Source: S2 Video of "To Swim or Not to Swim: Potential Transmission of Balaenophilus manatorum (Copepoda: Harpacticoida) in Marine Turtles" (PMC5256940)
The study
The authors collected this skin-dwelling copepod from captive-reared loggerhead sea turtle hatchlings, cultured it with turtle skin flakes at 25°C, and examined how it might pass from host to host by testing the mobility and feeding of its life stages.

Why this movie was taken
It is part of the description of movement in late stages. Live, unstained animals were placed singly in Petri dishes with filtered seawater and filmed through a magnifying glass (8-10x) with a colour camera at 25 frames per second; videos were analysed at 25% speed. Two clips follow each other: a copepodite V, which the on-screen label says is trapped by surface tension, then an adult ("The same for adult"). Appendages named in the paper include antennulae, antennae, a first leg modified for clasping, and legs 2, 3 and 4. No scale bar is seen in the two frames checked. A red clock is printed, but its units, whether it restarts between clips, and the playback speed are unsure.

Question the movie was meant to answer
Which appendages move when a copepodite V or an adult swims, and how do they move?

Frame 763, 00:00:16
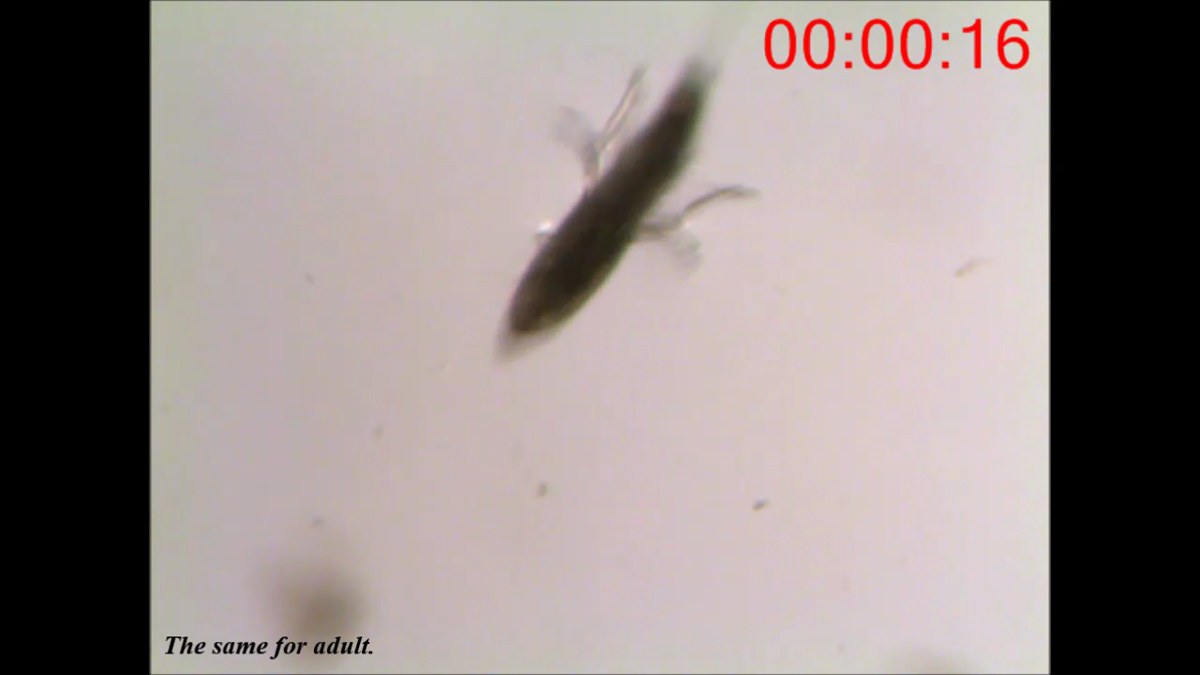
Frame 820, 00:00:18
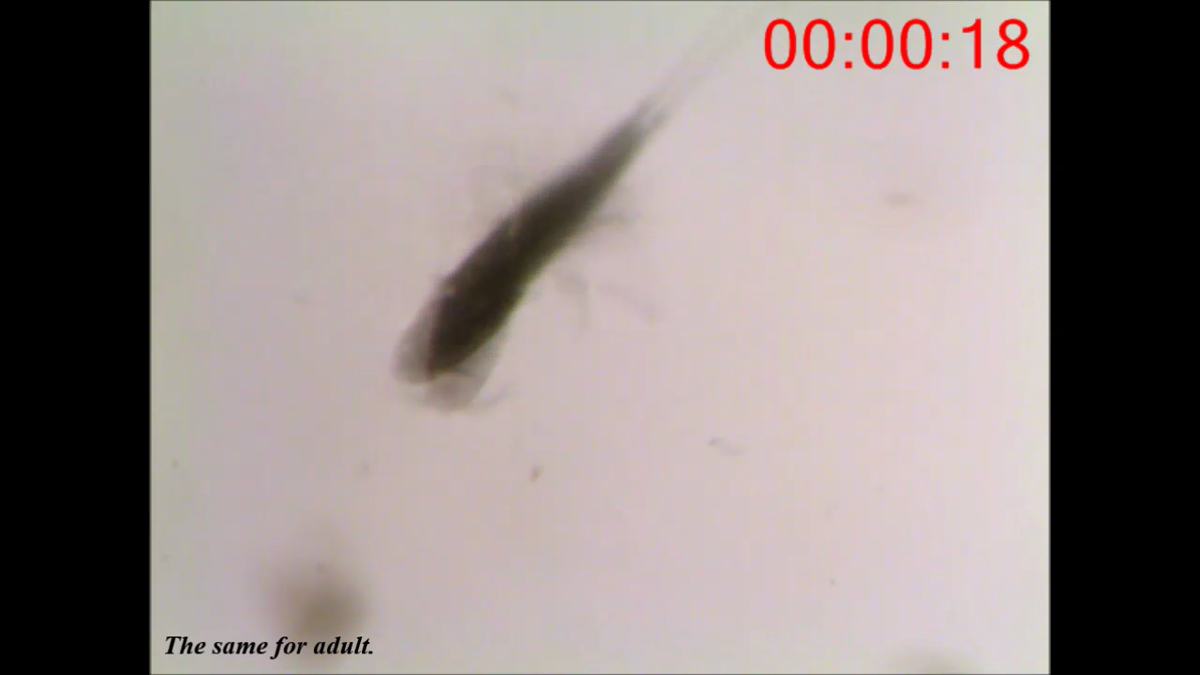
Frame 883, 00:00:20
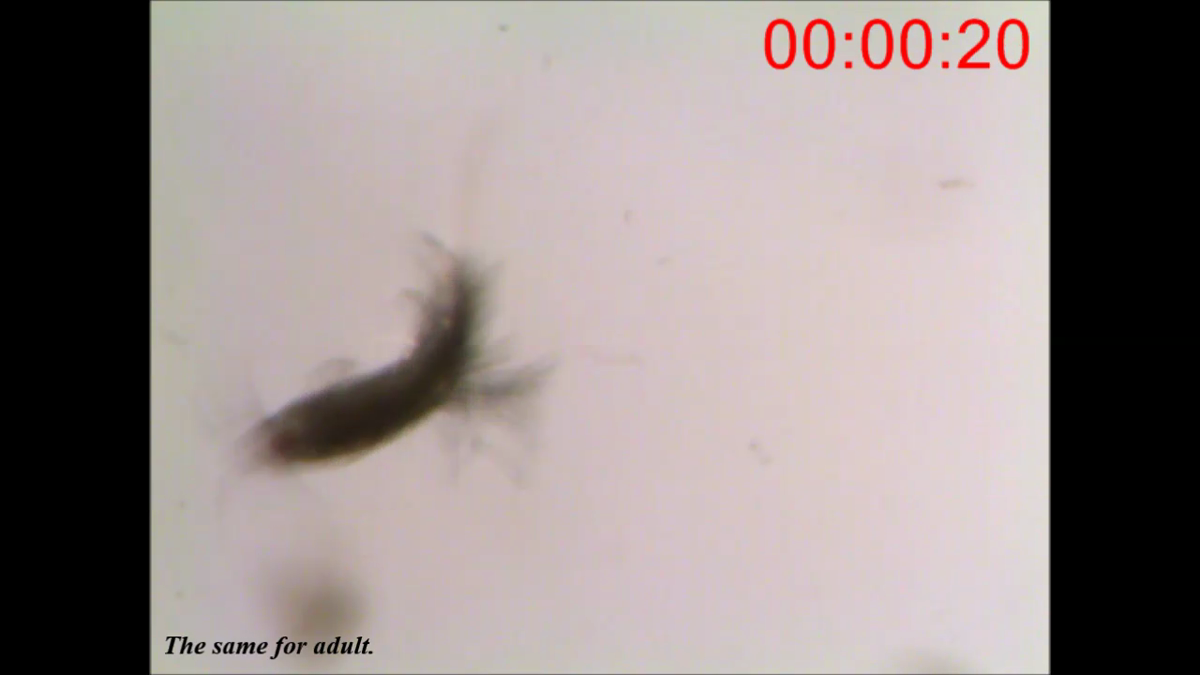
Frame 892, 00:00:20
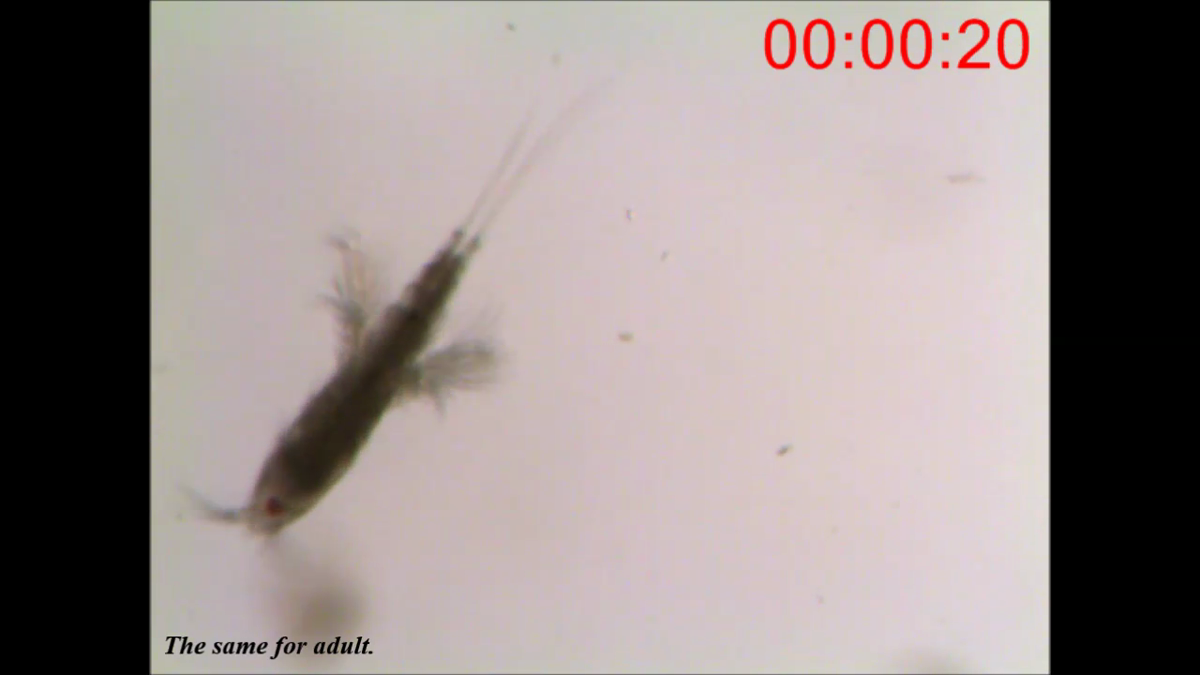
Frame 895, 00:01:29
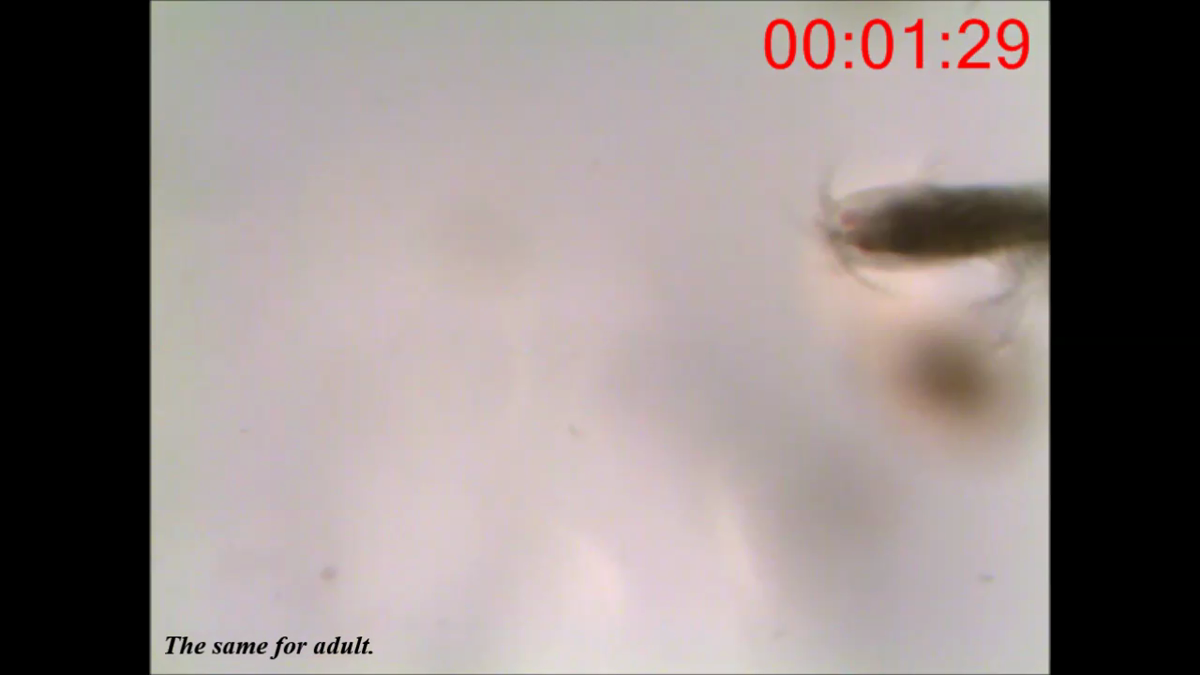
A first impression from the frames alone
Two kinds of effort in one adult: antennules-folded kicks without headway, then antennules-spread rowing that advances. Seen: in frames 678 to 785 the antennules are folded or hidden in the sampled views, the hooked limbs are out or blurred, and there is no clear forward gain. Around frames 856 to 892 the antennules are extended in most views and the animal moves ahead of the debris. The copepodite also shows a folded view (frame 250) followed by spread rowing (frames 286 to 321). Inference: these may be two motor programs, an escape-like kick and a cruising row, and the film may defeat the first more than the second. The background does not describe two gaits.

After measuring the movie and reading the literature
Copepod kicks in place, then swims away
In one clip of one adult turtle-skin copepod, about seven kicks with the feelers mostly swept back swing its head out of the picture plane and gain little ground, and then, in a single change, it spreads its feelers and moves off; whether it came loose or switched swimming style was not tested.

The first reader saw two kinds of effort in one adult: antennules-folded kicks without headway, then antennules-spread rowing that advances. The contrast exists once, in 1 of 2 adult clips. Two gaits are not shown. No stimulus, second animal or resolved beat is available to test them.

The adult first lies with antennules spread and legs still, drifting. From frame 622 it kicks about seven times. Between similar quiet poses it gains 15-40 px against a body core of about 335 px; over 622-817 the net is +63 px. Then it advances 224 px by frame 892. The break near 817-820 is in both lab and debris-relative tracks, the latter weak.

What looked like springing back is partly geometry. In the three of seven kicks that the frame edge does not clip, the head goes back 52-110 px while the visible tail end stays within 18 px; outlines shorten strongly in five of seven. The body swings out of plane about its rear. This fits a hold at the rear, but equally pitching without one. The idea that the hooked limbs are the anchor failed: their tips move with the body.

The antennules do differ: scored spread in 13 of 66 kicking frames, 18 of 25 advancing frames and 88 of 98 frames of the second clip. Sharp, full-length frames confirm true backward folding. Yet antennules also reach forward during the stall (643, 694, 718-730, 754), the index is continuous, rowing at 832-856 gains nothing, the fastest advance starts from a folded frame, and windowed displacement and antennule index are uncorrelated (rho 0.09). The copepodite's fold is one source image, with unchanged slow progress.

I still favour one repertoire under two mechanical conditions, at about 50%: a hindered animal kicks, then is freed. The stall and the change are seen; the hold, the surface film and the release are untested. Two motor programs, and pitching kicks without any hold, each stand at about 20%.

S3 cannot test this: no adult, and its copepodite V is too blurred. The source paper says antennulae, antennae and legs 2-4 make backward strokes and that swimming was not analysed in detail; its tables and figures on legs and size show no gaits. In Oithona, antennules collapse along the body with the first escape kick; the harpacticoid Tigriopus has routine hops and stronger escapes. What remains is an unreported detail of one clip, of a known kind.

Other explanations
1. Two motor programs, escape-like kick and cruise (first reader), about 20%. For: antennules spread in 13/66 versus 18/25 frames; the kicks pitch more; copepods fold antennules in escapes. Against: one change in one animal, no stimulus, intermediate and one-sided antennule states, no window correlation. A phase difference in antennule state alone cannot tell it from the best explanation.
2. Pitch without a hold: kicks are aimed out of the image plane, so travel is hidden and the head seems to recoil, about 20% (raised after). For: tail end stays while head moves 52-110 px; outline shortens to 216-274 px in five of seven troughs. Against, for the antennules: swept back in sharp full-length frames. Against, for the stall: the animal returns to the same place between quiet poses (+15, +40 px).
3. Drift, camera move or splice, about 5%. Against: 0/95 duplicate sampled frames in 607-892, lab and debris tracks break together, blurred dirt stays fixed. Drift does explain 607-619.
Remaining 5%: something else.

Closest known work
PMC10784515 (opened, passages) is nearest: Oithona davisae escape; antennules collapse along the body to reduce drag with the first kick, then legs stroke and abdomen flips. Same: folded antennules with body-flexing kicks. Differs: cyclopoid, electrical stimulus, high-speed, free-swimming. Left as new: only that one adult Balaenophilus shows a long antennules-back kicking phase without headway before one spread-antennule advance.
PMC13725759 (opened, passages): harpacticoid Tigriopus californicus, routine hop-and-sink and stronger escape jumps; trajectories under suction flow, no antennule state in the passages seen.
PMC5256940 (opened, passages): source; antennule backward strokes, no gaits.
PMC5457584 (opened, passages): cites the source's swimming result only.
PMC3480368 (not opened, abstract): nauplii with separate swimming and jumping modes.

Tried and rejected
My own first wording, that the whole body springs back against a hold: narrowed after checks, since the visible tail end hardly moves and the outline shortens. Hooked limbs held in the film as anchor: not supported, limb tips move with the body (the tip finder is crude, positive control 607-619 moves as one). Four of seven troughs could not be measured for the tail because of clipping. Debris-relative displacement as main measure: few, non-rigid matches. Red-eye visibility as pose measure: falls with blur. Step correlation of antennule index with displacement: negative, confounded by blur and pitch. Beat frequency and displacement per beat: not possible at every third frame. S3 antennule scoring: too blurred; its detections included a dark corner. Search on surface-trapped copepods: no match. Two-cluster test of stroke types: not possible with one animal and unresolved beats.

